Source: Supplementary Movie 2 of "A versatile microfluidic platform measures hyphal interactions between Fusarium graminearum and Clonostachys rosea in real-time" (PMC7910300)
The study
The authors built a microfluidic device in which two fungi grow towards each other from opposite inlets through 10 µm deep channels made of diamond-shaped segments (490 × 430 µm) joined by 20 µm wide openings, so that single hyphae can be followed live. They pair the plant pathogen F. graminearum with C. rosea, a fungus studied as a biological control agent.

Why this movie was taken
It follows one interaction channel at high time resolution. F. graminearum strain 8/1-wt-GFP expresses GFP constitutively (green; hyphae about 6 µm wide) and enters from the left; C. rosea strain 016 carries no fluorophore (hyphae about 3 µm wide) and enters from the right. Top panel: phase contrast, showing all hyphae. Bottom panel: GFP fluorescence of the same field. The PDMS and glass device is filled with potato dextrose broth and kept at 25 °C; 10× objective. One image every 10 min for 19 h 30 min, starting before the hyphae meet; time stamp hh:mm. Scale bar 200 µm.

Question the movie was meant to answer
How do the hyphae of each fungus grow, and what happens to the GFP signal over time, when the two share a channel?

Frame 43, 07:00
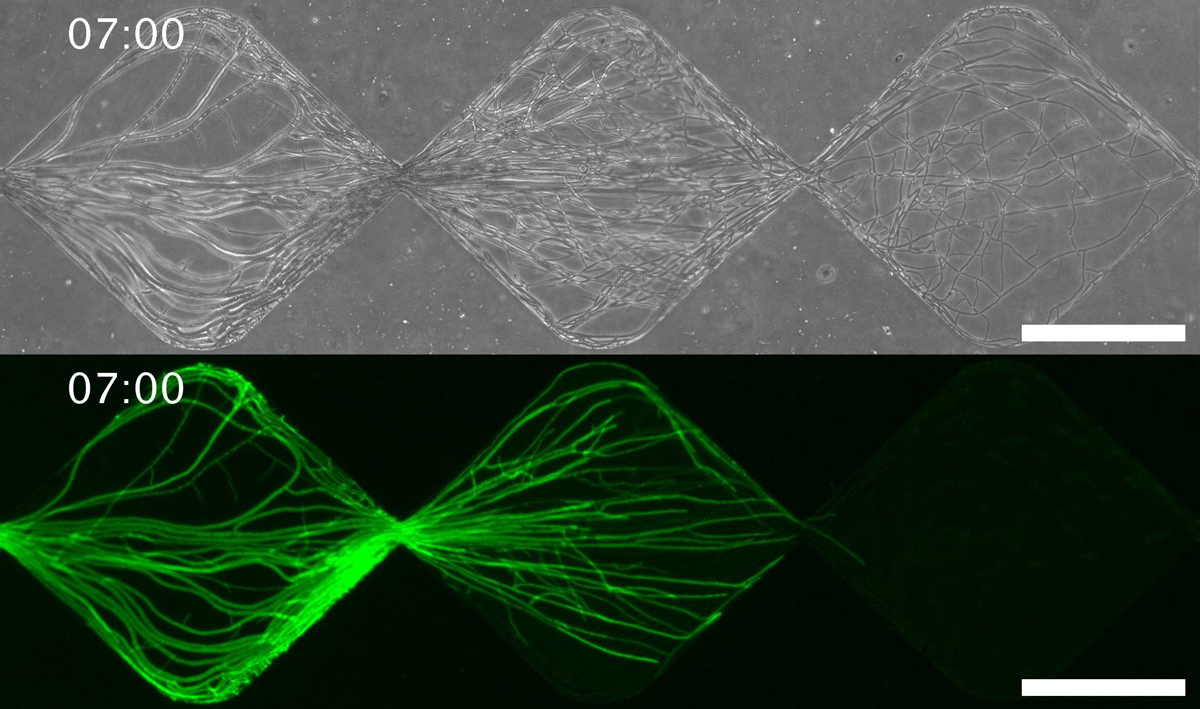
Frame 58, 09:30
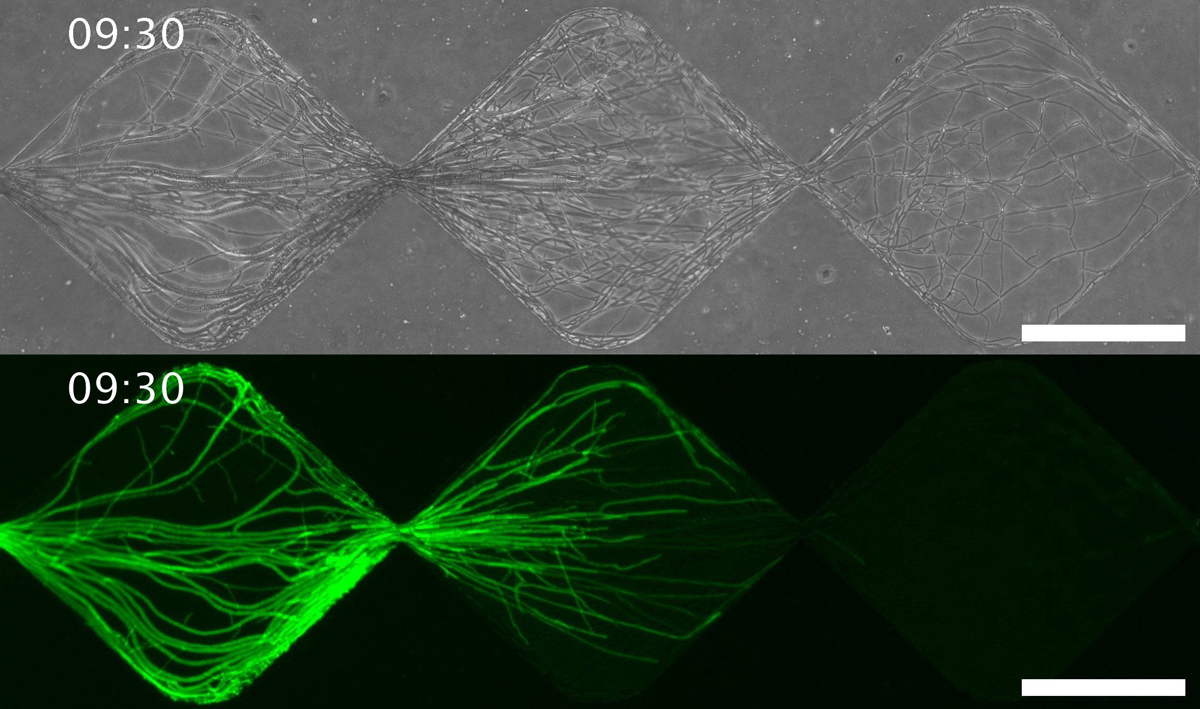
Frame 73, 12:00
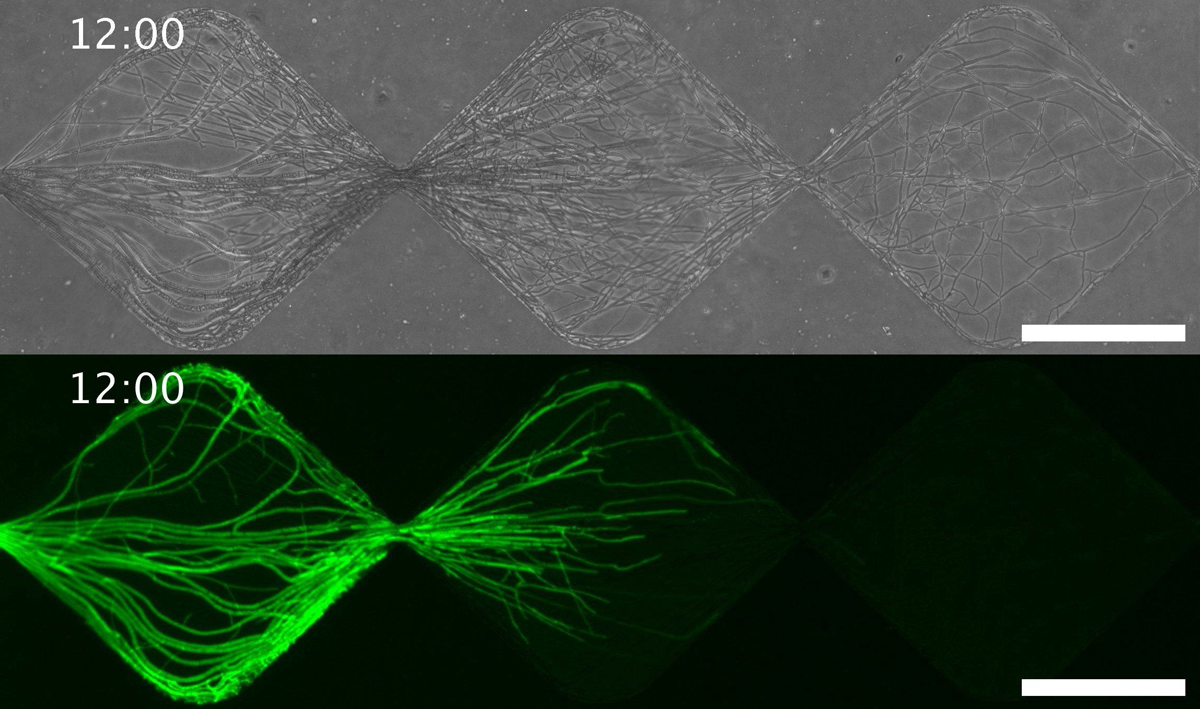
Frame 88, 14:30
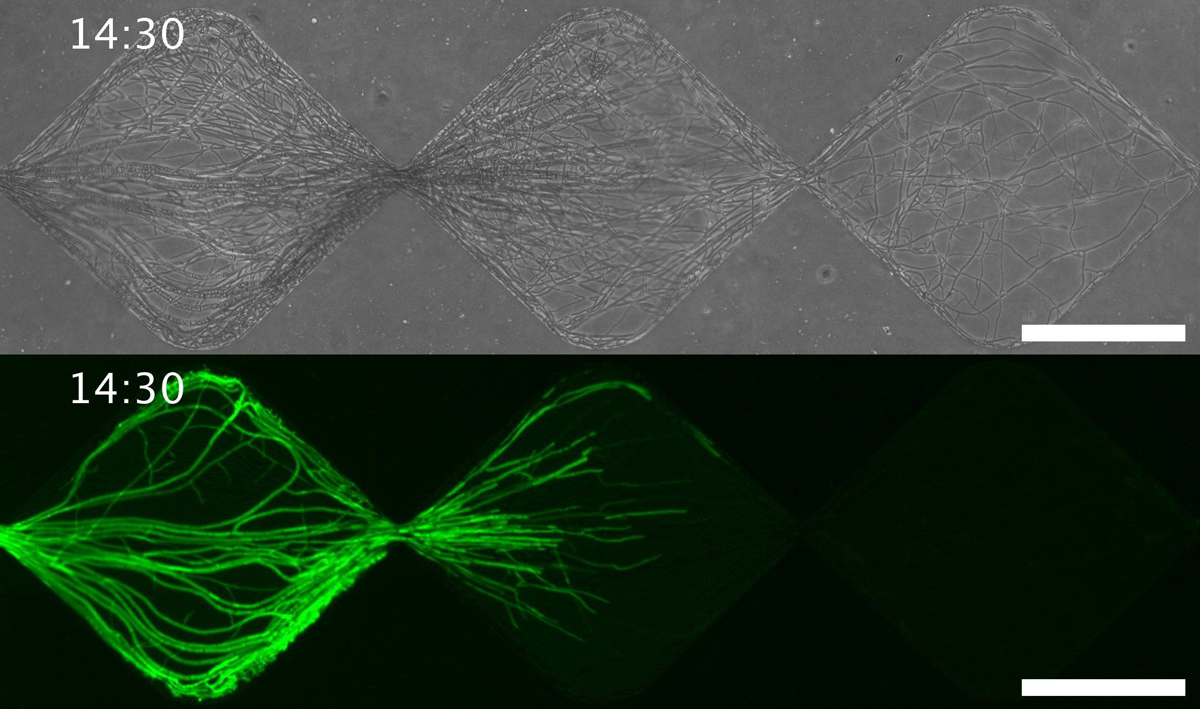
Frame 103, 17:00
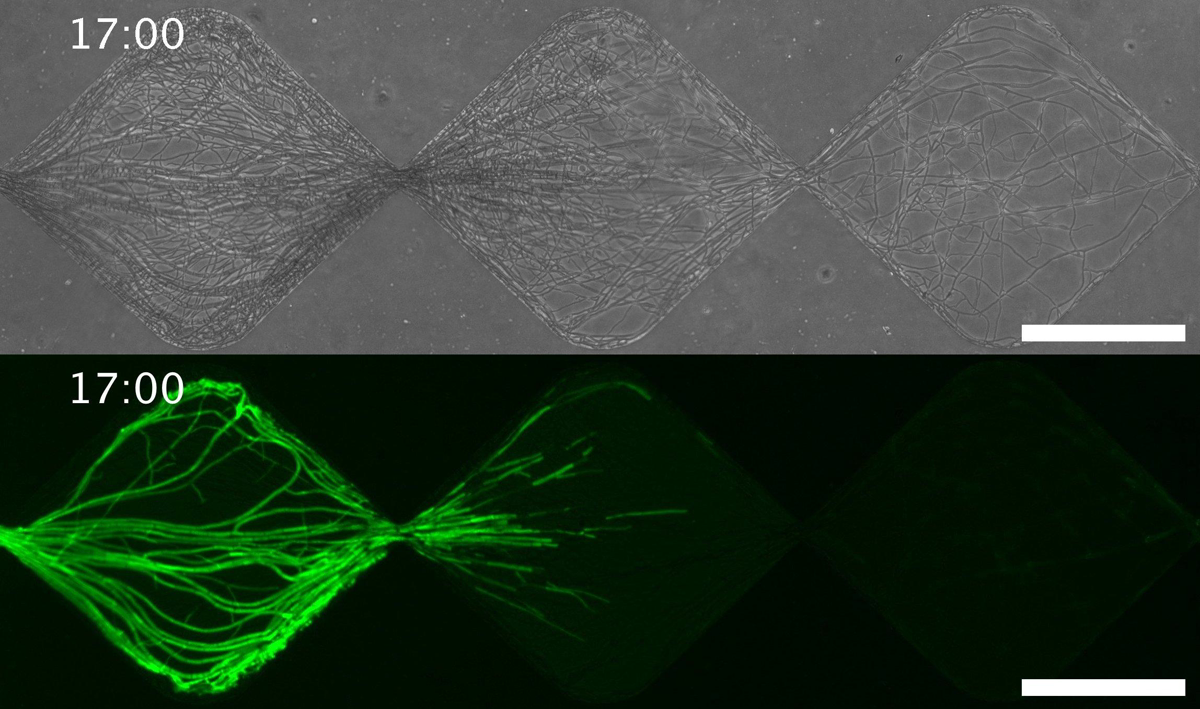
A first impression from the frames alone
Clonostachys hyphae light up in two separate waves. Seen: weak patchy signal along hyphae starts near 05:20, peaks near 08:00 and largely fades by 12:00. It returns from about 15:20 and is strongest at 19:30, partly on the same hyphae. The authors describe GFP in Clonostachys, but the rise, fall and second rise are not explained by the background. Inference: the first wave could follow release from the pioneers and the second release from the middle segment, with GFP degraded between. A regulated fluorescent metabolite or stress autofluorescence could also give two waves.

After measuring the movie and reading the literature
Attacking fungus glows, fades, then glows again
In one filmed channel, unlabelled threads of the attacking fungus Clonostachys light up weakly, fade and light up again while it kills a green-glowing Fusarium; the authors already described and plotted this but did not explain it.

The missing tests come first. Nothing here identifies the fluorophore: there is no unlabelled-Fusarium green channel, spectrum or antibody stain in what I read, and no second time-lapse. The one mechanism test possible on the pixels did not support a simple account.

What is seen is solid for one channel. Unlabelled Clonostachys rosea hyphae brighten, fade and brighten again in the GFP channel. Contrast peaks at 08:00, bottoms at 13:30 and is slightly higher at 19 h than at the first peak. All 20 of 20 pieces lit at both peaks show the dip, though only 12 of 20 end brighter than they first were. Of pieces chosen on the second wave alone, 28 of 29 dip and 22 of 29 had a clear first wave. Of first-wave pixels, 85% relight, against about 7% by chance. Movie 3 shows the same, but is a crop of this experiment.

Artefacts are small. Focus drifts slowly and phase sharpness dips slightly near 12 h, but labelled hyphae show no matching fade and return. Rising light in the medium reduces contrast between 8 and 10 h, yet intensity above outside background also halves.

The paper already reports it. Results and the Movie 3 legend say that fluorescence rose, fell and rose again; Figure 4b plots it with a flat control. The Discussion suggests transport of prey cytoplasm and leaves the dip unexplained.

The first reader's two releases remain open. For: loss from the right and left thirds of the middle segment peaks at 05:50 and 17:00, and the first wave begins earlier nearer Fusarium in the 20 pieces, though not in the set of 29. Against: total prey loss is near its maximum while C. rosea fades, one-source models fail in 4 of 4 cases, and a flexible two-source model reaches R2 0.46. No red network is evident in the dsRed pairing. My own earlier claim, that the network relights from the far side, failed per piece (rho 0.06, p 0.80) and is withdrawn.

Control channels show the signal needs the interaction; they do not show it is GFP. I put prey-derived material at 45% and induced C. rosea fluorescence at 35%. The cause is untested, the claim covers one channel, and the finding is already in print, so it scores low. The decisive experiment is the same channel with unlabelled Fusarium.

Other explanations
1. Autofluorescence or a fluorescent metabolite induced in C. rosea by the encounter, about 35%. For: poor match to prey loss; no evident red counterpart in the dsRed pairing; C. rosea self-interaction is shown only in bright field. Against: nothing direct; flat non-interacting controls do not exclude an induced signal.
2. A steady fluorophore whose brightness or location changes (acidity, vacuoles, transport), about 12%. For: 20 of 20 pieces peak together and dip. Against: no sensor; not testable here.
3. Contrast loss from brightening medium as the sole cause, about 5%. It contributes at 8-10 h, but intensity above outside background also halves.
4. Focus, lamp or display drift, about 3%. For: one-way focus drift and a small phase-sharpness dip near 12 h. Against: no matching dip in the labelled hyphae; flat outside background; flat published control.

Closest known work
PMC7910300 (source, opened): the same movie and the same two-wave curve; it lacks a cause. What I add is small: 20 of 20 pieces dip, 85% of first-wave pixels relight, and prey loss does not track the waves. PMC9225460 (opened, passages): GFP-labelled C. rosea attacking Botrytis and absorbing nutrients; the label is in the predator and no rise and fall is described in the passages read. PMC7396978 (not opened, abstract): ample autofluorescence in Trichoderma atroviride, relevant to rival 1. PMC8027207 (not opened, abstract): quantum-dot nutrient tracing in mycorrhizal networks. The Coprinopsis transport paper (Schmieder) cited by the authors was not found.

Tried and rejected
Withdrawn: a second wave starting farthest from Fusarium (strip averages); per piece rho 0.06 in 20 and -0.37, p 0.051 in 29. Withdrawn: hyphae farthest away are brightest in both waves; true only of final brightness in pieces lit at the first peak. One-source models, 4 of 4, failed; the two-source model is too weak (R2 0.46). Pioneer hyphae fade from about 5 h, fitting the first rise in time, but their loss is 0.5 units/h or less against about 20 for the middle segment. Prey loss is not corrected for bleaching or new GFP synthesis. First- and second-wave brightness per piece correlate weakly (rho 0.36, p 0.12). A check returned nothing and was replaced by checks. Drift, duplicates, background and focus were rejected as sole causes.

